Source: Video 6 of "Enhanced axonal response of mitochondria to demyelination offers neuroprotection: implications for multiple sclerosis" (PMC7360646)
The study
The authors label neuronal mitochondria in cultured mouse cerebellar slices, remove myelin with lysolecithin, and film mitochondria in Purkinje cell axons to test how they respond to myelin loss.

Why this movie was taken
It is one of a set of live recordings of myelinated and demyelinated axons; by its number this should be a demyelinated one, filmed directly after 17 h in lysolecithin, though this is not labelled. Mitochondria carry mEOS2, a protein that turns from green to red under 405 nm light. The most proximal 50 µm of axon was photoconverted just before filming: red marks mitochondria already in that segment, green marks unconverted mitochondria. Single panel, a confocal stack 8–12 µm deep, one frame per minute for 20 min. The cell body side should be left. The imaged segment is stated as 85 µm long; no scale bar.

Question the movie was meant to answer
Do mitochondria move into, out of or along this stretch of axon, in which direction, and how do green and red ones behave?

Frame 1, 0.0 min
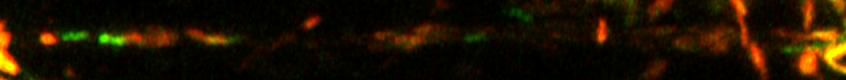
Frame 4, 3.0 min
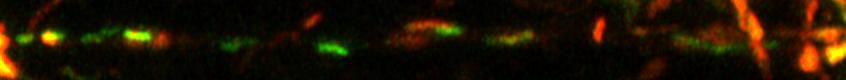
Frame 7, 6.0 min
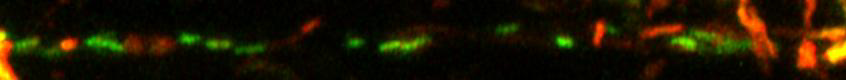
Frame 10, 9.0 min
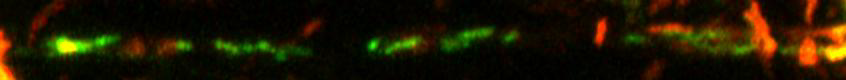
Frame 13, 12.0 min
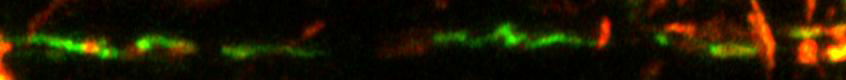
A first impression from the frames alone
Mitochondria enter without matching loss of residents, so the segment appears to gain mitochondria rather than exchange them. Conversion removes unconverted signal at the start, so some recovery is expected from turnover alone. Here, though, most converted residents stay while unconverted mitochondria rise several-fold, and only one converted resident clearly runs far outward. The axon starts sparse and ends with a train near the soma and a dense cluster farther out. A gain this large in 20 min could not continue for hours without filling the axon, so it is probably a burst, or it is balanced later by export or inward return. In other slice cultures outward and inward movers were about equal (PMC4551771).

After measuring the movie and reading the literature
Incoming mitochondria pile up at one spot
In one nerve fibre that has probably lost its myelin, fresh mitochondria arrive while most older ones stay, so the filmed stretch appears to gain mitochondria for about 16 minutes, but by the end nearly all the extra area sits in one local pile-up, and none of the three similar films checked ended with a comparable gain.

The movie shows the first part of a Purkinje axon in which mitochondria already present were turned red, so arrivals appear green. The reader saw arrivals accumulate without residents leaving and inferred a net gain.

First, the limits. The two colours cannot be calibrated, border crossings cannot be followed at one frame per minute, and focus is not stable: red profiles beside the axon change area by 0.64 to 1.94 times. The measured gain must be read with that in mind.

Between the soma end and the short red profile, unconverted signal rises 3.5-fold. Total area in either colour rises 1.6-fold, after a 1.9-fold peak at frame 17. Dimming the late frames by up to 1.5 times, to mimic a focus change, reduces the end gain to 1.19-fold. Most proximal residents persist; one red rod runs out early and a second yellow-red object late. Green does not recover in static red profiles.

What the first reading missed is where the gain goes. About 85-90% of the net area gain lies in one zone of roughly 11 um just before the short profile. The rest of the segment ends 6% above its start, or below it after correction. Total content falls after frame 17. A burst fits, but 20 minutes cannot establish it.

The net gain is seen in this 1 of 4 demyelinated-looking films. MOESM5 shows a large relative green rise with almost no change in total; MOESM2 and a fourth film, of unverified file name, end lower, possibly through focus loss or bleaching. Of two myelinated-looking films, one gains 15% and one loses 7%, and the first also has the second-largest local gain. So this film does not show that the gain or the pile-up is caused by myelin loss.

The paper already makes the main point: stationary residents, more mitochondria entering from the soma after demyelination, and content rising over days. Fig. 1e panel ix looks like this very movie, pile-up included. Fig. 2 concerns other neurons, and there Miro1 raises entry without raising content. I found no within-film content balance and no comment on the pile-up; Supplementary Figs. 1-3 were not available.

Influx above export with local gathering is the best reading, at about 60%. Arrest or jamming, soma origin of the cluster and later export are untested. The remaining novelty is small: one local pile-up in one axon.

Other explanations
1. Focus or tilt change inflates the total: static profiles change in opposite directions (1.94x, 1.35x, 0.71x, 0.64x). For: it can account for much of the 1.59x. Against: it does not easily make a dark zone rise from 93 to 2256 px, and green objects visibly travel. Main cause of the apparent total gain ~20%.
2. Recovery after conversion only (unlabelled replaces converted, total constant): disfavoured here by persistent residents and total area up, but the focus uncertainty leaves room; it fits MOESM5, where green rises 2.8x and total 1.05-1.14x. ~12%.
3. Green recovery from a dark state, or residents dimmed by the 405 nm pulse: no green/red rise in static profiles. ~3%; dim residents would still exaggerate intensity ratios.
4. Entry from the distal side as the main source: green at x~690-740 from frame 2 and the cluster lies at the distal end of the segment. ~5% as main source; some contribution likely.
5. Not specific to myelin loss: MOESM10 (myelinated-looking) gains 15% and has the second-largest local window gain, 1086 px. This does not exclude a net gain but argues against calling it a demyelination effect from this film.

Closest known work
Nearest opened: PMC7360646 (source). Same: newcomers enter while residents stay, and content rises after demyelination. Left over: only the within-film, one-axon content balance and the local pile-up.
- PMC10092519 (opened passages): raised content in demyelinated axons across nine models, fixed tissue; no live balance.
- PMC4551771 (opened passages): cerebellar slices, 36.1% outward and 32.6% inward movers in control, inward 21.6% after LPS; no lysolecithin, no photoconversion.
- Kiryu-Seo 2010 (only its title in a reference list): demyelination increases stationary mitochondrial size and transport speed; not opened.
- PMC13131547 (search hit, not opened): model of mitochondrial jams in axons; a lead for the pile-up only.
- PMC5997755 (search hit, not opened): outward/inward balance sets density in worm neurons.

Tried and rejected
- Focus correction by scaling late frames 1.2-1.5x: total gain 1.40x, 1.33x, 1.19x; rest of axon without the cluster 0.90x, 0.84x, 0.73x. The gain survives but its size does not.
- Crossing counts at the borders: not attempted; identities ambiguous at 1 frame/min.
- Lagged correlation for direction: p=0.057 here; positive in other6 (p<0.01), MOESM2 (0.013), MOESM7 (0.027) and MOESM10 (p<0.01), 0.097 in MOESM5, so it does not separate conditions.
- Axon length covered: 56 to 65% at threshold 40 but 80 to 79% at threshold 20, so no wider coverage.
- MOESM2 and other6 lose total signal (0.76x, 0.75x); focus loss or bleaching is possible, so they are weak counter-examples.
- A failed view call (35); other6 was seen only in a montage and pixel measures. MOESM3, likely panel vi, not opened because the five-movie limit was used.

